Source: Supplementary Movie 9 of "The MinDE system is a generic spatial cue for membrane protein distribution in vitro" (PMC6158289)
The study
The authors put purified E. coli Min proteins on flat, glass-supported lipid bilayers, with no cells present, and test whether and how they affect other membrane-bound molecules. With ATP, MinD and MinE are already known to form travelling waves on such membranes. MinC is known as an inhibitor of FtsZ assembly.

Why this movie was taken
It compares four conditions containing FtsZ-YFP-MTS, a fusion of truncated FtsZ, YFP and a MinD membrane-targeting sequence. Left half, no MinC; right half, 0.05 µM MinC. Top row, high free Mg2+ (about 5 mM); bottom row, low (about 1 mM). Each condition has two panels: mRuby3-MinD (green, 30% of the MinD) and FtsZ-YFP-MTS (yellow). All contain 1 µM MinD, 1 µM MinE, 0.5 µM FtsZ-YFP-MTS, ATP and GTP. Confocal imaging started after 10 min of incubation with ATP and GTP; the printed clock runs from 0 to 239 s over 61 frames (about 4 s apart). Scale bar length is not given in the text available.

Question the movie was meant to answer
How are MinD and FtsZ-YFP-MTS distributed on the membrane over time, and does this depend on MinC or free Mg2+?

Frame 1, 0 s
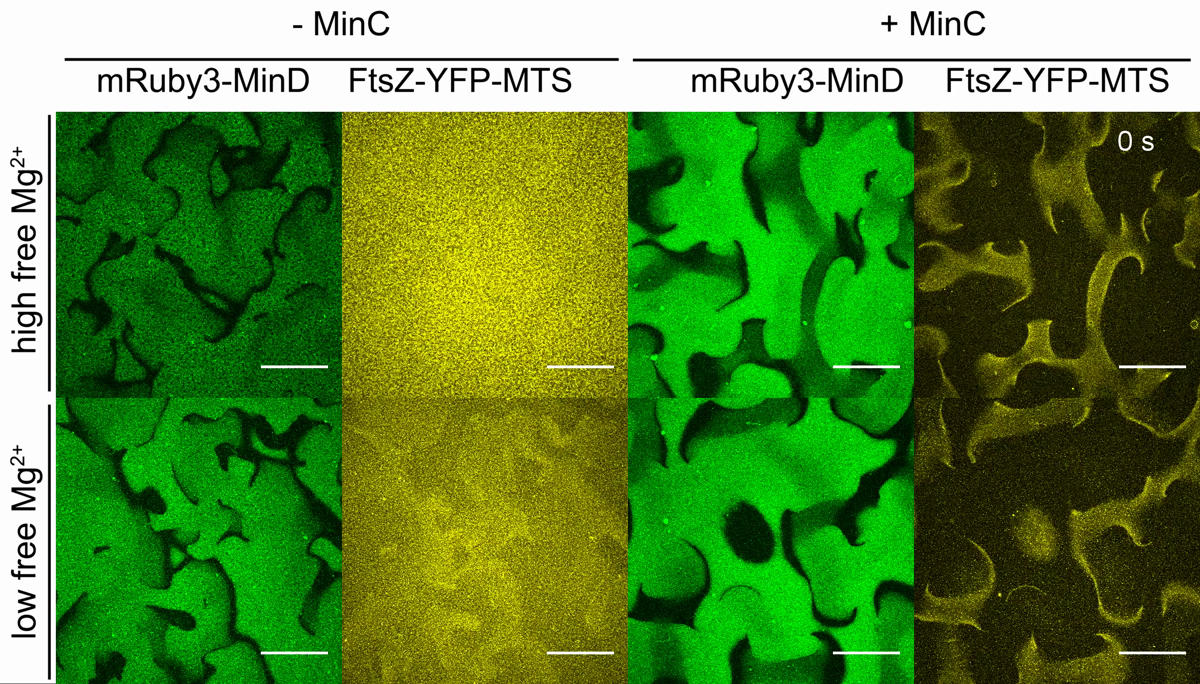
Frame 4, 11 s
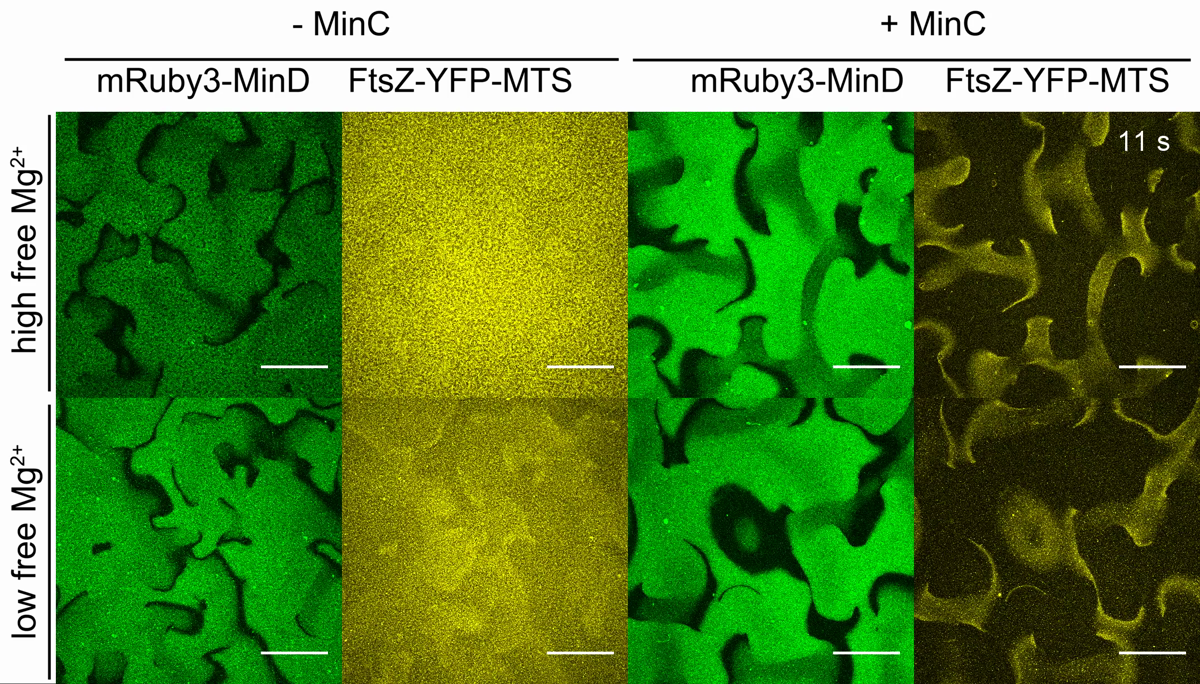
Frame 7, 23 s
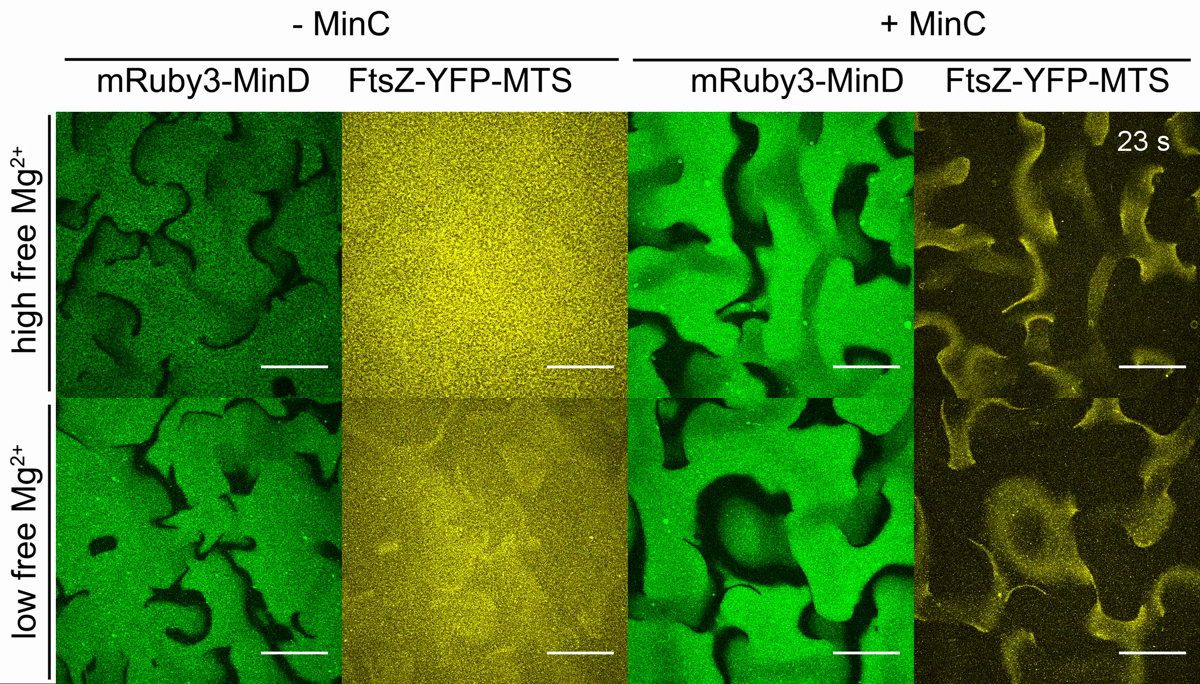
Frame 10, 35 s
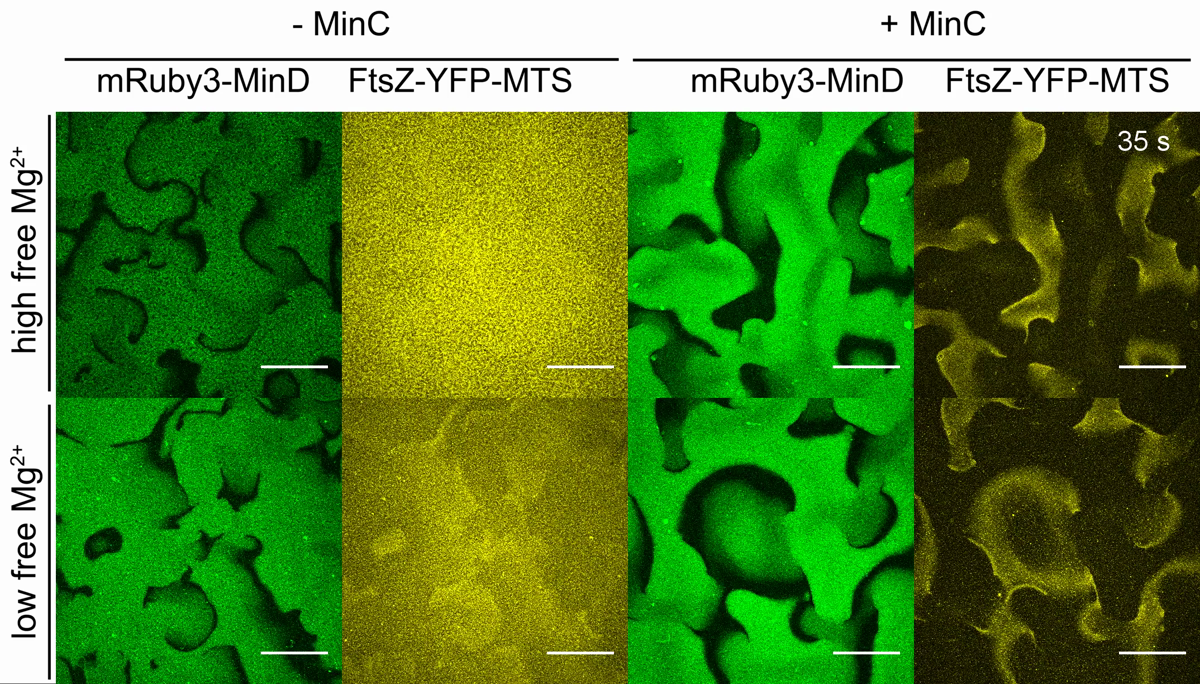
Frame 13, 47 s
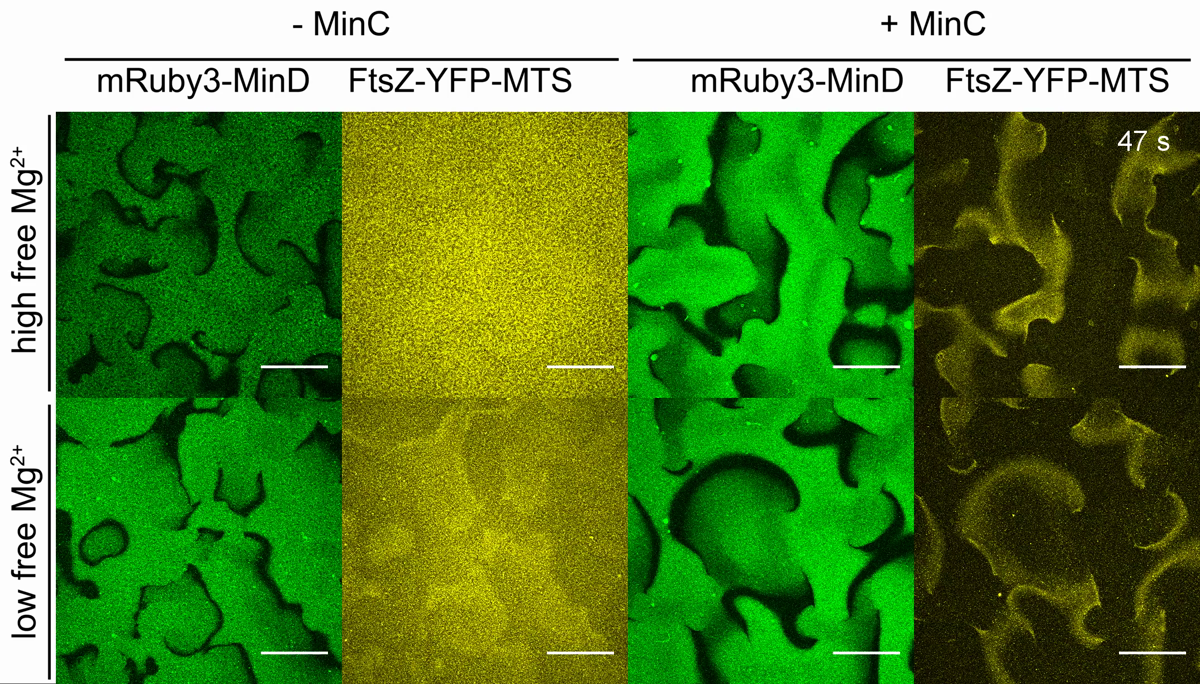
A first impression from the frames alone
The self-opening release zone repeats about 10-15 s later than the field around it, then catches up. The notes give one cycle near 120 s for the whole field, but this focus seems to run more slowly. The oval seen at 0 s is still smaller at 131 s and comes close to its old size only around 135 s or slightly later. MinD returns to its core at 11 s in the first round and at about 147 s in the second, roughly 136 s apart. The later merger of the large arc with its neighbour recurs about 124 s apart (67 and 191 s). The second outbreak therefore seems to reach the same arc stage in less time. Inference: front speed is not a fixed property of MinDE here. A late focus spreads faster because the surrounding MinD has been bound longer and is closer to release, as in a phase wave rather than a purely triggered one.

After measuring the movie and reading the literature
A late protein-release spot partly catches up
In a purified bacterial protein system, one spot that sheds its MinD protein about 20 seconds later than the rest of the field then sends out a ring about a third faster than its previous one; fronts there do run faster where MinD has been bound longer, but whether the longer binding causes the speed is untested.

MinD repeatedly binds the membrane and is shed in moving dark fronts. In the +MinC, low-Mg2+ panel one patch sheds its MinD with no front arriving, twice, and each hole grows into a ring. The reader said it repeats late and then catches up. That is so, for this one focus and one repeat. MinD returns to the core after 139-142 s at five thresholds, against a field median near 116 s; about 1% of distant points are as slow. The second ring is faster in 9 of 9 directions (1.01 against 0.77 um/s), yet it has fully caught up in only 3 of 9. Fronts over the whole panel are not faster. The outward fall in period and the faster ring are the same fact.

The cause is not shown. What was bound before the first opening was not filmed, so the claim that MinD ahead of the second ring had been bound longer cannot be tested where it was made. In round 2 the membrane ahead had in fact been bound for less time than the core, and the ring slowed as it went.

A wider relation does hold as a correlation. Fronts are faster where MinD was bound longer in 4 of 4 panels of this movie, 4 of 4 of Movie 3, and within the same pixels over many cycles of Movie 8 (rho 0.54). Movies 3 and 8 lack MinC and FtsZ. It is absent from 0 of 6 regular targets in Movie 2, that is, none of the six shows it, though bound time hardly varies there. I first thought nearness to rotating wave tips explained it; tested, that failed. Colliding or newly started fronts do not explain it either. But speed matches the bound time after the front at least as well as before it (0.57 against 0.52). So speed and local repeat time vary together; which drives which is open. Calling it a phase wave goes further than the data: bound times vary too widely for a fixed local clock.

Self-opening spots are not slow as a rule: 4 of 9 in this movie, and 22 in Movie 8 were ordinary.

The paper's Fig. 5 and Supplementary Figs 15 and 16 show the patterns without this analysis. Brauns et al. (PMC8175580) already describe Min phase waves and defect turbulence. What is left is a modest measured relation: a new case of known wave behaviour.

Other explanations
(a) Reader's cause, longer-bound MinD ahead makes a faster front: about 25%. For: the relations above; prior bound time keeps a partial rho of 0.37 given the next bound time and tip distance. Against: speed matches the NEXT bound time as well or better (0.57 against 0.52; partial 0.44 against 0.37; same order in both -MinC panels). In round 2 the membrane ahead of the arc was bound for less time than the core (113 falling to 94 s). 
(b) Nearness to rotating tips, which I had favoured: about 7%. Tested and it failed: speed against tip distance rho only 0.08 in Movie 8, and -0.04 given bound time. Tip finding is poor in Movie 9 (11-19 of 61 frames). 
(c) Fronts colliding or starting, giving false high speed: about 5%. Speed does depend on front divergence (rho -0.32 to -0.50), but the relation survives its removal. 
(d) Pure fixed local clock: about 4%; bound times vary 74-111 s (5-95%). 
(e) Fixed membrane patch or MinC/FtsZ: about 3%; Movies 3 and 8 have neither protein, and Movie 8 period does not persist at two cycles (-0.09). 
(f) Threshold, bleaching, drift: about 1%.

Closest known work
Nearest: PMC8175580 (opened, passages read). Same: Min patterns in vitro include homogeneous oscillations, phase waves with velocity inverse to the phase gradient (in simulations), defect turbulence, mixtures of them, and non-uniform front velocities in low chambers. Different: driven by chamber height; no per-pixel period or speed-against-bound-time measurement in passages read. What is left as new: that measured covariation and one late focus partly catching up. PMC9388104 (opened): mentions spirals, chaotic patterns, homogeneous pulsing. PMC8155659 (opened): standing waves of a MinD mutant. PMC7755385, PMC7314552 (not opened, abstracts): mitotic waves start where the clock is faster, the reverse of this focus.

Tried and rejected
Slow self-opening foci as a rule: 9 openings found in Movie 9; 4 slow (core 139 s; three at the 94-98th period percentile), 5 ordinary (23-73rd). Movie 8: 38 found, 22 usable, bound-age percentile 0.60 (p=0.32), period percentile 0.61. Against the reading as well: speed change between rounds against period is weak with MinC (rho 0.21, 0.13) and absent without (-0.02, -0.07); within-pixel change -MinC 0.06 (low Mg) and 0.31 (high Mg); Movie 8 speed does not match bound time one cycle earlier (-0.04); Movie 2 0/6 panels, periods uniform to 0.7-2.6%. My own tip-distance explanation failed. The focus-to-tip distance printed in a check is not used: phase is undefined at the core. Six of eight listed searches concerned Min or waves in it; none turned up this measurement, which does not prove absence.

